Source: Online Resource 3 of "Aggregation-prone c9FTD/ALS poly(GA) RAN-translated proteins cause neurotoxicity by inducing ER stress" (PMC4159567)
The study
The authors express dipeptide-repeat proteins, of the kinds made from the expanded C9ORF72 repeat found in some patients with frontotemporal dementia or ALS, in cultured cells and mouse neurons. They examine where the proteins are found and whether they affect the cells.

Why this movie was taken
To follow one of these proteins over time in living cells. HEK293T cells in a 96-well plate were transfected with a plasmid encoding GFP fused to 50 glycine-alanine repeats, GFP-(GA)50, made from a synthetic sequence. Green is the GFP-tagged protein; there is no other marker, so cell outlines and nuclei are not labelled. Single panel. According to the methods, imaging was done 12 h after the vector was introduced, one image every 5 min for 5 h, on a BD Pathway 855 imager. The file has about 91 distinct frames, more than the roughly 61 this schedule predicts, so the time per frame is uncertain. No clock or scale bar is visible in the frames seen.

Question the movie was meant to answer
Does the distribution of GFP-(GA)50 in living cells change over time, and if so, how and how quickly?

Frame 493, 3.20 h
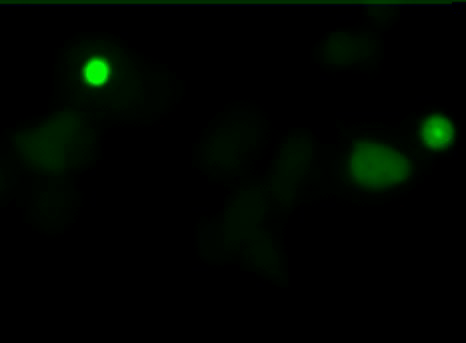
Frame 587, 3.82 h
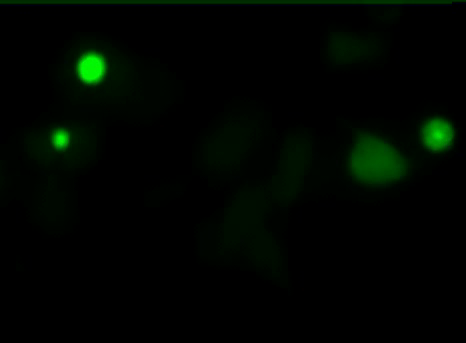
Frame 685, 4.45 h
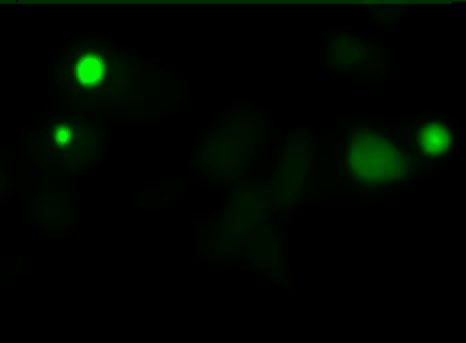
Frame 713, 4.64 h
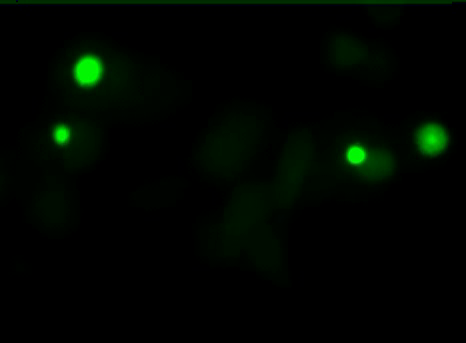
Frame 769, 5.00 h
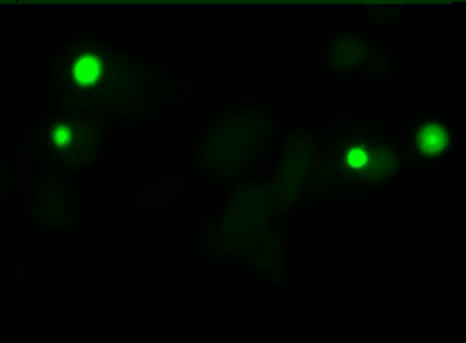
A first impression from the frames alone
A leftover rounded pool drains much more slowly in the last cell than in the first, too slowly for freely exchanging monomer. Frames: the last cell loses about half its dispersed signal in one image, but the rounded patch then loses only about a tenth in almost half an hour. In the first cell a similar patch largely fades over roughly half an hour. Knowledge: GFP-(GA)50 is only about 33 kDa by composition, and GFP-sized monomers usually cross nuclear pores passively within minutes. Inference: if the patch is nuclear, its protein may be bound, oligomeric or otherwise retained, or capture at the inclusion has slowed. If not nuclear, some cytoplasm is inaccessible to the inclusion. Neither a fast sink nor simple pore diffusion alone explains the difference between cells.

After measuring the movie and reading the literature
Leftover protein pool fades slowly after clumping
In all three cells seen to form a clump of this disease-linked protein, some dispersed protein stayed behind and faded over tens of minutes, and in one of the three it faded at less than half the proportional rate of the others; where that leftover sits and why it is slow were not tested.

What would decide the mechanism could not be tested: there is no nuclear marker, no photobleaching, no GFP-only movie and no second movie. What follows is a description of three cells.

When dispersed GFP-(GA)50 condensed into an inclusion, some stayed dispersed in 3 of 3 converting cells and faded over the following tens of minutes. In the last cell the contrast is sharp. Cytoplasm fell to the inclusion's halo level within one image (46.9 to 12.9), while a smooth rounded patch remained, 4-5 times brighter than the halo on the opposite side. It is not glare. It probably is not a neighbouring cell either, since it kept falling while other cells brightened, and a true overlapping lobe beside cell 2 did not fall.

The first reader's numbers need correction. The file has about 49 real images, so the window is five images over 20-25 minutes. The patch lost 21% raw or 27% net, not a tenth, with two flat images. The display dimmed at the first conversion, and cell 1 was caught mid-conversion; both exaggerate the contrast.

Aligned after the collapse, cells 1 and 2 lost 55% and 51% in four intervals and the last cell 27%. So 1 of 3 cells is about 2.4 times slower in proportion. Analysis choices make its range touch that of cell 1, and cell 2 depends on an assumed background. Absolute losses are similar in all three, which would suit removal at a constant rate, but cell 1 decays exponentially over eleven images, which speaks against that. Ordinary variation between cells is not excluded. I leave the cause of the difference open.

The slow phase itself has half-times of about 20-60 minutes, assuming no refill. If the pool is nuclear, as its size and the indented nuclei in supplementary material 2 suggest, this is slow: EGFP re-equilibrates across the nuclear envelope within 5 minutes. Complexes or binding are plausible, as the paper's blot shows very large GFP-(GA)50 in the soluble fraction, although a near-monomer band is present too.

The nearest known result is EGFP-LC3, retained by a proposed complex. The source paper reports the rapid conversion, but I found no mention of the leftover in its text, Fig. 2 or supplements 2, 4 and 6. What remains new is a small description: three cells, one movie.

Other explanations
Not mutually exclusive; percentages are for a major contribution.
(a) Uptake-limited removal, similar absolute loss in every cell: for, slopes 2.4, 2.2, 3.0 grey/image, last inclusion barely grows after its first image (354->369 px), cell 2 slightly linear; against, cell 1 decays exponentially and cytoplasm stays near halo level, so the sink does not look saturated. 25%.
(b) Refill by synthesis: for, reference cells brighten about 10-14% over the window; against, cytoplasm would refill too and does not. 25%.
(c) Cell-to-cell difference in envelope area, geometry or time of capture: one cell is slower, so ordinary variation is not excluded. 35% for the between-cell difference.
(d) Neighbouring cell under the patch: against, the patch keeps falling while neighbours brighten and the true lobe beside cell 2 does not fall. 8%.
(e) Glare: against, far-side halo 11-12 v 46-59 in the patch. 3%. Halo in cell 1 is 8.6-11.1 against a 27-14 patch, so glare correction matters more there.
(f) Rescaling plus choice of start image: explains part of the reader's contrast, since cell 1 was mid-conversion at 303 (inclusion 292 then 454 px) and the display dimmed there. Does not create the slow phase.
(g) Inclusion blocks nuclear transport: cytoplasmic poly-GA impairs nucleocytoplasmic transport; exit of poly-GA itself within minutes not tested. 10%.

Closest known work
NEAREST: PMC2843706 (opened). EGFP-LC3 crosses the nuclear envelope much more slowly than EGFP, proposed cause a small oligomer or complex >60 kDa. Same: a small GFP fusion retained longer than free diffusion predicts. Different: another protein, no inclusion, measured by photobleaching with known nuclei. Left as new: only the description, in 3 cells, of a leftover GFP-(GA)50 pool fading over tens of minutes after inclusion birth.
PMC3011017 (opened): soluble mutant huntingtin complexes before inclusions, by FRAP; no leftover-pool drainage.
PMC4785097 (opened): huntingtin inclusions grow by drawing in diffuse protein, depleted monomers afterwards; no compartment comparison.
PMC8368079 (opened): yeast huntingtin inclusion growth scales with cytoplasmic concentration and surface area.
PMC8221807 (opened): cytoplasmic poly-GA impairs nucleocytoplasmic transport.
PMC5886201 (opened), PMC4159571 (opened): poly-GA inclusions cytoplasmic, some nuclear; indentation of nuclei (first paper).
PMC8842533 (opened): with DNAJB6b/DNAJB8, poly-GA is diffuse in nucleus and cytoplasm.
PMC5780497 (opened): GFP nuclear permeability 0.111 um/s.
PMC9437005 (opened): simulated size-dependent pore passage.
PMC7455042 (opened): polyGA and polyQ inclusions; no drainage found.
Papers were read by keyword passages, not in full. Searches 16-21, 27, 28, 33 showed no measurement of poly-GA leftover drainage.

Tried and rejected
Counting all 775 frames as data (about 49 real images). Direct grey-level comparison across frame 303 (whole field dims). Starting cell 1 at its first inclusion image (still converting). Neighbouring cell and glare. Bleaching (reference cells brighten). Inclusion brightness for mass balance (clipped near 245-255). My own first idea that constant-rate removal explains the between-cell difference (weakened: cell 1 decays exponentially). Claiming different protein mobility in the last cell (one cell, five images, no mobility test).

